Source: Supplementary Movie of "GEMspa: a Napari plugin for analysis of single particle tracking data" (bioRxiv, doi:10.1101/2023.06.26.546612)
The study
The authors present a software plugin that locates fluorescent tracer particles in movies, links them into tracks and quantifies their motion, so that physical properties of the cell interior can be inferred.

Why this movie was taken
It is the example data set used to demonstrate each analysis step. It shows an hPNE (human pancreatic) cell expressing nucGEMs: genetically encoded, self-assembling protein nanoparticles (about 40 nm) fused to a fluorescent protein and carrying a nuclear localization signal. Bright spots are nucGEM particles. The authors chose a cell with particles in both nucleus and cytosol. The nucleus was outlined separately with the DNA stain SiR-DNA, which does not appear to be included in this file. No treatment is described. Single greyscale panel, spinning-disk confocal, 100 frames per second (10 ms per frame) for 4 s, 400 frames. No clock or scale bar is printed; pixel size is not stated.

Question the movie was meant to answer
How do the particles move over time in the nucleus and in the cytoplasm, and does their motion differ between the two compartments?

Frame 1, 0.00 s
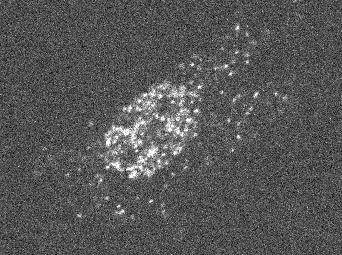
This hPNE cell carries its own probes of crowding: nucGEM subunits self-assemble into particles of about 40 nm, which thermal energy jostles through the surrounding nucleoplasm or cytosol. Their motion reports how freely something the size of a large macromolecular complex can move. In the nucleus, chromatin and nuclear bodies should obstruct them; in the cytosol, ribosomes, cytoskeleton and membranes should, with active stirring by motors and metabolism adding to thermal motion. Sampling every 10 ms should reveal whether the two compartments constrain them differently.

At the start, the nuclear localization signal has clearly biased the distribution: particles crowd an oval that is almost certainly the nucleus, while far fewer lie in the cytoplasm, mostly beyond its two ends, as expected of an elongated cell. Importins probably carry subunits in before assembly. Finished particles are near the upper size limit for nuclear pores and far too large to diffuse passively through them, so the cytosolic ones probably assembled there or escaped during an earlier mitosis.

Inside the nucleus, particles surround several sparsely occupied pockets, perhaps nucleoli or dense chromatin that exclude them, although no marker here identifies these. One frame shows where particles are, not yet how they move.

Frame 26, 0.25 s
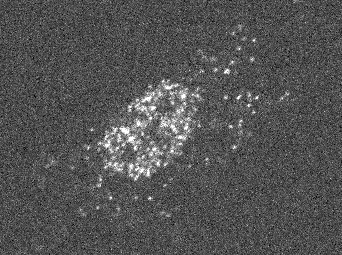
Thermal jostling is already reshuffling the nucGEMs while the structures around them hold still. Within a quarter of a second the fine pattern of nuclear particles has been rearranged, yet the oval they fill and its main sparse pockets remain in place. That persistence argues against chance gaps and strengthens the idea that nucleoli or dense chromatin exclude 40 nm particles; chromatin and nuclear bodies generally rearrange much more slowly than this. Occasional signal in the pockets could be particles above or below them.

In the cytoplasm, sparse particles shift by short, differently directed steps and stay in roughly the same neighbourhoods, with no sustained directed run evident. This fits diffusion through a crowded cytosol better than motor-driven transport. Some sharpen or fade, as the bright one near the cell's far tip does by the end, probably by moving in depth through the thin optical section. No crossing of the nuclear boundary is discernible. Nuclear particles are too dense to follow individually here, so which compartment is more mobile remains open.

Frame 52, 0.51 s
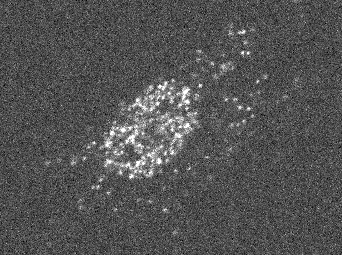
Diffusion continues in both compartments, and one cytosolic nucGEM now stands out as hardly diffusing at all. Just beyond the nucleus's left end, it keeps the same position through this quarter second while neighbours come and go. An average cytosolic particle spreads several times farther in that time, so this one is probably bound to something slow, or caged by perinuclear membrane or cytoskeleton. A second, on the side of the right-hand cluster facing the nucleus, also shifts little, but its small wandering is about what the slowest few of many freely diffusing particles would show by chance, so it is weak evidence for a cage.

The sparse nuclear pockets persist, although particles around them change arrangement at every sampled step, further supporting stable obstacles. A strip of cytoplasm between the nucleus and the right-hand cluster also stays nearly free of sharp particles; organelles might exclude them, or the cell may be differently shaped in depth there. Farther out, a bright particle in the group beyond the nucleus gives way to a faint patch, consistent with particles separating or leaving focus. One particle lingers just outside the nuclear edge, but no crossing can be established.

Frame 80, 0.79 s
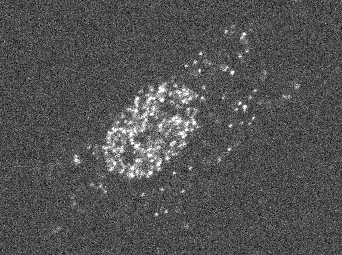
Diffusion keeps mixing the nucGEMs, but within a nuclear layout that is now better defined. Particles repeatedly occupy a narrow ridge between two sparse pockets, one near the left end of the nucleus and one more central, even as the bright spots along it change. The pockets' edges waver from moment to moment without the pockets themselves moving, so the ridge is probably an accessible channel between slow obstacles, such as nucleoli or dense chromatin. Whether individual particles stay in it cannot be told at this density.

In the cytoplasm left of the nucleus, farther out than the particle held at its left end, one bright signal keeps to the same small area but is not a single trapped particle. Compact at first, it resolves into two spots side by side at about 0.72 s, then merges into an irregular patch. At least two nucGEMs therefore share this space and jostle within it. Elsewhere, the cytosolic groups rearrange without a shared direction, and those near the far tip blur and sharpen as if moving through focus. Local mobility therefore seems uneven, but a difference between compartments is still unproven.

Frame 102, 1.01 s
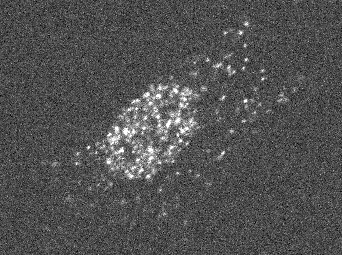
Diffusion pulls apart the pair that had shared a small space. Left of the nucleus, the bright patch holds its area for most of this interval, dims as it broadens, and by the end leaves two smaller, separate spots. That fits two or more nucGEMs that were close neighbours rather than one fixed aggregate. Nearer the nucleus, by contrast, the particle held at its left end has not moved, so lasting attachment and chance company occur side by side.

Within the nucleus, the ridge between pockets is clear at first but later breaks into scattered spots, and faint signal partly fills the central pocket while the left one stays darker. Particles probably pass above, below or along the edge of the central obstacle, so its exclusion looks leakier than before.

Below the nucleus, cytosolic particles dim in much the same area while those toward the far tip stay sharp, so they probably moved in depth; bleaching would be expected to dim particles everywhere. The compartments still cannot be ranked for mobility.

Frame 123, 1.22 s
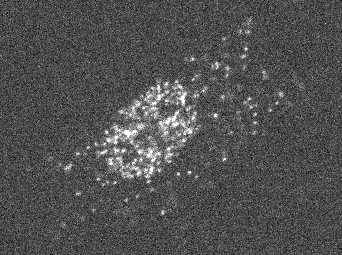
Diffusion keeps both populations moving, but several cytosolic nucGEMs now stay in small neighbourhoods long enough to suggest local confinement. One signal well below the nucleus's right side remains within a short distance throughout, drifting slightly as it changes from elongated to compact to irregular. Another directly below the nucleus holds nearly the same position while sharpening from a dim smudge. Cytoskeleton or membranes may be caging them, although slow diffusion would look similar over 0.2 s.

That sharpening, and the row of particles that becomes clear below the nucleus's left end, supports movement in depth over bleaching for the earlier dimming. A particle also sharpens in the sparse strip right of the nucleus and stays there, so that strip is not inaccessible, as organelle exclusion might have implied.

Inside the nucleus, particles again line the ridge between the left and central pockets, while a third pocket toward the right end stands out by the end. The ridge's return favours a stable obstacle layout with fluctuating occupancy.

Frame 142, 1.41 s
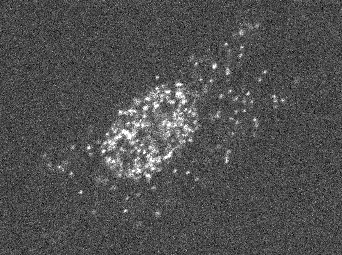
Diffusion disperses some cytosolic neighbours while other nucGEMs barely leave home, so confinement in the cytosol looks uneven. The group left of the nucleus, where one bright signal had seemed trapped, spreads into several weaker spots over a wider area, weakening the fixed-aggregate reading. The signal well below the nucleus's right side elongates and intermittently resolves into two spots, so it too is probably two particles sharing a small space rather than one caged particle.

By contrast, the particle directly below the nucleus drifts only slightly. Another appears just outside the upper nuclear edge midway through and hardly moves for about 0.1 s, perhaps held by perinuclear membrane or cytoskeleton; its arrival does not show nuclear exit. The particle in the strip right of the nucleus stays put but dims, probably shifting in depth.

Inside, one bright patch on the ridge above the left pocket persists while spots around it change, suggesting a favoured or slowly exchanging site; turnover within it cannot be resolved.

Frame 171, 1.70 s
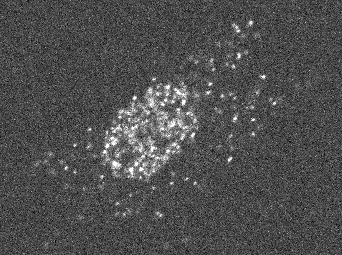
Diffusion thins the favoured site proposed in my last note without emptying it. The bright patch on the ridge above the left pocket stays strong for about 0.15 s, then breaks into scattered spots, but its neighbourhood remains more densely populated than the nucleus on average. Its spots change while the crowding stays, so a site that exchanges nucGEMs explains it better than lasting binding of individual particles. The left and central pockets remain recognizable, so both the obstacles and this crowded place outlast the particles that mark them.

In the cytosol, the case for local trapping strengthens for one signal. The particle just outside the upper nuclear edge stays almost in place for the whole 0.3 s, dimming only briefly, while other cytosolic groups rearrange. If it is the same particle, perinuclear membrane or cytoskeleton probably holds it. Well below the nucleus's right side, two faint spots give way to one compact signal and later elongate, consistent with two particles jostling within a shared small space. The steady signal directly below the nucleus also splits late, so it too may be a pair. This points to uneven cytosolic mobility, but does not yet rank cytosol against nucleus.

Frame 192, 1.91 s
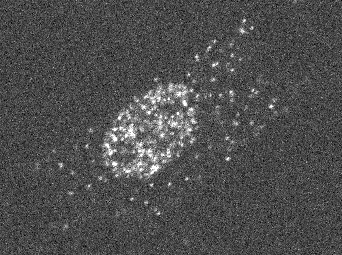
Diffusion keeps exchanging nucGEMs through a nuclear landscape that holds still. The thinned site on the ridge brightens again about 0.1 s into the interval and stays bright to the end, so the crowding belongs to the place: it may be an open space between obstacles that refills as particles pass through. The pocket toward the right end also becomes clearer, with particles rearranging along its rim.

In the cytosol, several particles form a row leading away from the nucleus's upper right shoulder for more than 0.1 s. They jostle without a common outward movement, so this is not evidence of nuclear export or motor transport; a corridor between organelles or along cytoskeleton could align them, as could chance. Farther below, another particle stays within a small neighbourhood for the full 0.2 s, as does the one outside the upper nuclear edge, while the row below the nucleus's left end disperses. Just below the nucleus's right half, one particle now barely moves at all, like the one held at the nucleus's left end. Cytosolic mobility still looks uneven, but the compartments cannot be ranked by eye.

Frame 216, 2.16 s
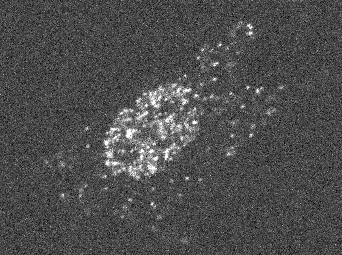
Cytosolic nucGEMs now show a sharper split between free diffusion and apparent trapping. Below the nucleus's right half, one particle holds essentially the same position for the full 0.25 s, and another just left of the nucleus behaves similarly, with a brief fade. Meanwhile, the group farther left spreads and blurs, and particles below the nucleus's left half rearrange. In other mammalian cells, freely diffusing 40 nm GEMs would typically wander a few tenths of a micrometre in this time, so these two are probably tethered or tightly caged, perhaps by perinuclear membranes or cytoskeleton.

The particles at the far tip shuffle among themselves without moving away, consistent with diffusion in a narrow cell extension whose edges confine them.

Inside the nucleus, the patch on the ridge weakens partway, then brightens again at the same place, supporting a repeatedly filled space between obstacles. The right-end pocket also persists while particles exchange around its rim.

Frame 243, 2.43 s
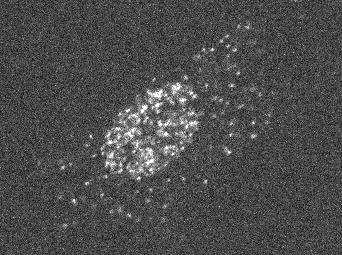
Several cytosolic nucGEMs stay nearly in place while their neighbours wander, so local trapping now looks better supported. The particle below the nucleus's right half has company: three spots spaced along that side hold their order for most of the 0.27 s and shift only slightly, the outer one away from the middle one. Such separate small drifts suggest individual tethers or cages rather than one shared carrier, though slow diffusion is not excluded. Just left of the nucleus, one particle still barely moves as a neighbour approaches it. Across the sparse strip to the right, another signal keeps its place while its shape fluctuates, perhaps a confined pair.

Toward the far tip, several particles line up along one margin of the group, probably where the cell edge limits their diffusion.

Inside the nucleus, particles gather into a new crowd. A bright line forms between the left pocket and the lower nuclear edge, then broadens within about 0.2 s into a patch that is among the densest places in the nucleus by the end. The ridge patch weakens but stays denser than average. Part of the central pocket is filling with faint signal, while the left and right-end pockets stay sparse, so particles probably pass over or under part of the central obstacle, whereas the other two exclude them more completely.

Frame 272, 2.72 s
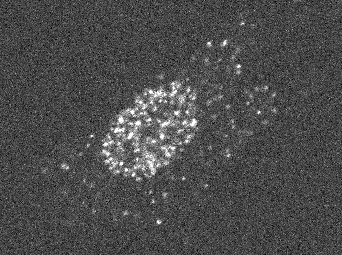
Several cytosolic nucGEMs are still held locally while others diffuse freely, but the holding does not look uniform. Of the three spots below the nucleus's right half, the middle one barely moves, the outer one drifts slightly farther out and the inner one fades. The two just left of the nucleus also nearly keep their places, fitting separate cages or tethers. The signal outside the upper nuclear edge, in the place where one was held earlier, persists for about 0.2 s and fades, leaving a blurred patch slightly to one side. It has probably loosened or moved in depth, so holding there may last only part of a second at a time.

Toward the far tip, the row along the margin lasts most of the interval, then thins, as expected of diffusing particles.

Inside the nucleus, the crowd near the lower edge keeps its place and density throughout while its individual spots change, and a band bordering the right-end pocket also stays populated. A crowd along the upper edge, by contrast, disperses after about 0.2 s. Rapid exchange around slower obstacles explains all three, with the lower-edge space simply staying full for longer.

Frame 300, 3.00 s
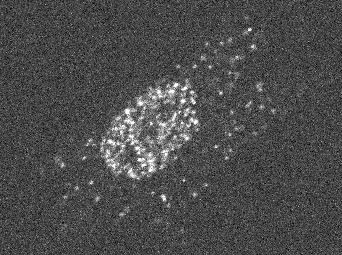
NucGEMs in the nucleus briefly trace the obstacles around them. About 0.1 s in, they line the inner side of the left pocket, form a curved line across the right side of the nucleus and string along its lower right edge. These lines last only about 0.1 s before breaking into scattered spots, while the left pocket stays sparse and the crowd beside it near the lower edge stays full. Probably the particles diffuse through narrow spaces between slow obstacles, and between obstacles and the nuclear envelope, without binding along the rims.

In the cytosol, two signals below the nucleus's right half still barely move. The middle one of the earlier three has now been held for more than a second, which strengthens the case for tethering or tight caging; the outer one keeps to a slightly wider area. The particle at the nucleus's left end has not left its place either. One farther below holds its place while dimming, then leaves a faint patch, so it probably left focus. The signal well left of the nucleus stays local but ends elongated, perhaps a confined pair. Beyond the upper right shoulder, particles keep rearranging, and one appears just outside the nucleus without a traceable crossing. The compartments still cannot be ranked by eye.

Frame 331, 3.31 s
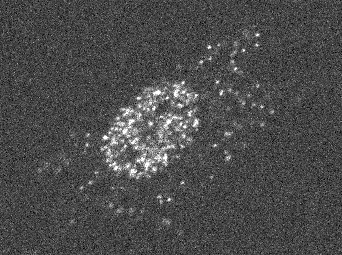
Diffusion briefly sharpens the nuclear layout again. The right-end pocket stays sparse while spots around it change, and about 0.2 s in, nucGEMs form a diagonal line across the strip between it and the central pocket. The line is already breaking up 0.05 s later. The strip is therefore probably a passage between slow obstacles that fills by chance, rather than a fibre the particles bind. The right-hand part of the central pocket is now at its fullest, while the left pocket remains clearly sparse.

In the cytosol, two signals out to the right of the nucleus's lower right edge shift little over 0.3 s, and one near the cell's outer edge beyond the right shoulder keeps its place throughout, fitting cages or tethers. Of the two below the nucleus's right half, the middle one creeps a little and the outer one wanders, so even the better-held particles have some freedom. Confinement elsewhere is looser. The bright signal directly below the nucleus holds for about 0.2 s, then gives way to weaker spots beside a neighbour, probably particles separating or leaving focus. Well left of the nucleus, the local signal ends as several blurred patches. Even within the cytosol, mobility depends strongly on the site, so comparing compartments needs distributions of many tracks.

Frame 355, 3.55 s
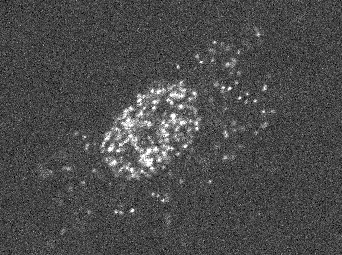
Diffusion keeps shuffling the nuclear nucGEMs around lasting gaps. The central pocket becomes clearer toward the end, when particles string along the ridge separating it from the left pocket. Below that ridge, near the lower nuclear edge, the crowd that gathered about 1 s ago stays populated throughout while its spots change and is most compact at the end. As with the ridge patch, an open space that repeatedly fills explains this better than lasting binding.

In the cytosol, a particle just outside the upper nuclear edge sharpens after about 0.12 s and then barely moves. It lies about a fifth of the nucleus's length along the edge from where the earlier signal was held, too far for one particle to have diffused in the brief gap between them, so it is a second particle lingering beside the envelope. The two signals right of the nucleus's lower right edge stay local, though the outer one jitters and the inner one fades, so caging or a flexible tether fits better than rigid attachment. The signals directly below the nucleus keep rearranging within their neighbourhood, while the row below its left end sharpens, probably by moving in depth. The compartments remain unranked by eye.

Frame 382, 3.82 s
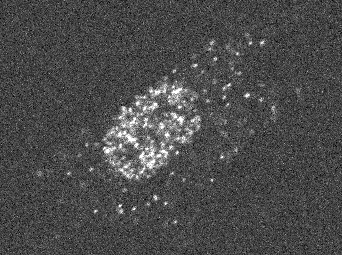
NucGEMs near the lower nuclear edge still fill the same crowd, while its individual spots change at every sampled step. It has now lasted about 1.4 s, and the ridge above the left pocket has likewise stayed denser than average despite its fluctuations, so roomy spaces between slower obstacles still fit. Weak, brief binding there could look the same. The left pocket is clear again by the end, and a sparse gap widens beneath the crowd along the upper nuclear edge, probably as particles shift around slow structures.

In the cytosol, the particle outside the upper nuclear edge flickers and creeps slightly along that edge, so slow diffusion or a loose tether suits it better than firm attachment. One below the nucleus's right half dims, then sharpens close to where it was, consistent with caging that allows some movement in depth. By contrast, a close pair beyond the right shoulder turns from side by side to stacked, then spreads. These varied behaviours within one compartment still prevent a ranking by eye.

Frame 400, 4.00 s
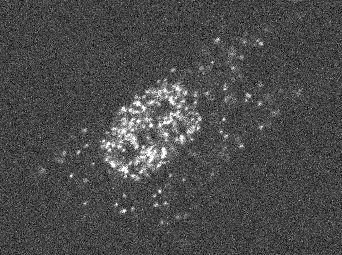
Diffusion keeps turning over the nuclear nucGEMs while the slower layout lasts to the end of the movie. At about 3.94 s they form a ring around a small gap in the right half of the nucleus, just below the right-end pocket. That area was well populated earlier, and the ring soon becomes patchy, so it is more likely a chance arrangement or a briefly cleared space than another fixed obstacle. The left, central and right-end pockets stay sparse. The crowd near the lower nuclear edge, now about 1.6 s old, keeps its place as its spots change, again fitting a roomy space between obstacles, though weak binding remains possible.

In the cytosol, a bright signal beyond the right shoulder holds its position almost throughout, then looks double, so two particles may share one cage. The particle at the nucleus's left end is still where it was at the start, the clearest case of holding in the movie. The one outside the upper nuclear edge also stays close by, whereas the bright signal below the nucleus stretches and ends as several separate spots.

Over 4 s, both populations show local, undirected reshuffling, with no sustained transport or traceable nuclear crossing. Cytosolic mobility is patchy and nuclear particles move among lasting obstacles, so the compartments can be compared only through averages over many particles.

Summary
NucGEMs are about 40 nm particles whose jostling reports how the surrounding nucleoplasm or cytosol restricts large complexes. The nuclear localization signal probably enriched them in the nucleus by importing subunits before assembly. That distribution is present at 0.00 s and still there at 4.00 s, with no traceable boundary crossing.

Within 0.25 s the fine nuclear pattern had reshuffled, while the nuclear outline and main sparse pockets stayed. Particles exchanged around these pockets throughout, lining the left one near 2.85 s. The left and right-end pockets stayed sparse; the right-hand part of the central one filled between about 1.9 and 3.3 s, then cleared. The ridge above the left pocket stayed denser than average for nearly all 4 s, thinning at times, and a second crowd near the lower edge gathered by about 2.4 s and lasted to the end.

In the cytosol, most groups rearranged without a shared direction, as diffusion predicts. A few signals hardly moved: one at the nucleus's left end for all 4 s, and one below its right half for much of the time after about 1.6 s. They are probably caged or tethered. Other local signals split, faded or wandered as ordinary diffusion allows.

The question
The movie answers this in part. In both compartments, motion is local and undirected: cytosolic mean squared displacement grows no faster than linearly up to 0.25 s, giving no sign of sustained transport. Nuclear particles rearrange among persistent gaps, and the cytosol mixes mobile particles with a few nearly fixed ones.

By eye the compartments cannot be ranked, but averages over all 400 frames favour the cytosol. Its pattern of particles loses memory of itself about 1.4 times faster than the nuclear pattern, and 1.2 to 1.5 times faster in each separate second; linked tracks agree in direction. Nuclear crowding in the image did not create this difference when particles of equal mobility were simulated. So nucGEMs probably move somewhat more slowly in this nucleus. Nucleoplasm is generally less dense than cytoplasm (PMC12356907), so obstruction by chromatin and nuclear bodies is a likelier guess than higher overall density. This is one cell, and dense nuclear particles are hard to link, so the size of the difference needs tracks from many cells.

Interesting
First, the left and right-end pockets hold only about a third of the average nuclear signal over 4 s, lower than chance gaps in a simple simulation of free diffusion. Nucleoli or dense chromatin may exclude nucGEMs. I am confident of the persistence, but not of the identity. Time-averaged occupancy overlaid on SiR-DNA and a nucleolar marker would test it.

Second, two nuclear sites stay crowded while their spots change: the ridge through nearly the whole movie, and the lower edge from about 2.4 to 4.0 s. They could be roomy spaces between obstacles or weak binding sites. The ridge is slightly denser than the simulation gave by chance; the lower-edge crowd is not, so confidence is moderate for the first and low for the second. Measuring residence times with sparser labelling would separate the explanations.

Third, the particle at the nucleus's left end drifts by only about 3% of the nucleus's length in 4 s, where an average cytosolic particle would be expected to cover about 15%. Over a quarter second, cytosolic particles differ more in how far they spread than one shared mobility predicts, though one particle supplies most of the nearly fixed cases. Perinuclear membrane or cytoskeleton may hold them. My confidence is high that mobility is uneven, and low on the cause. Tracking with ER and actin markers, then cytoskeletal disruption, would test it.

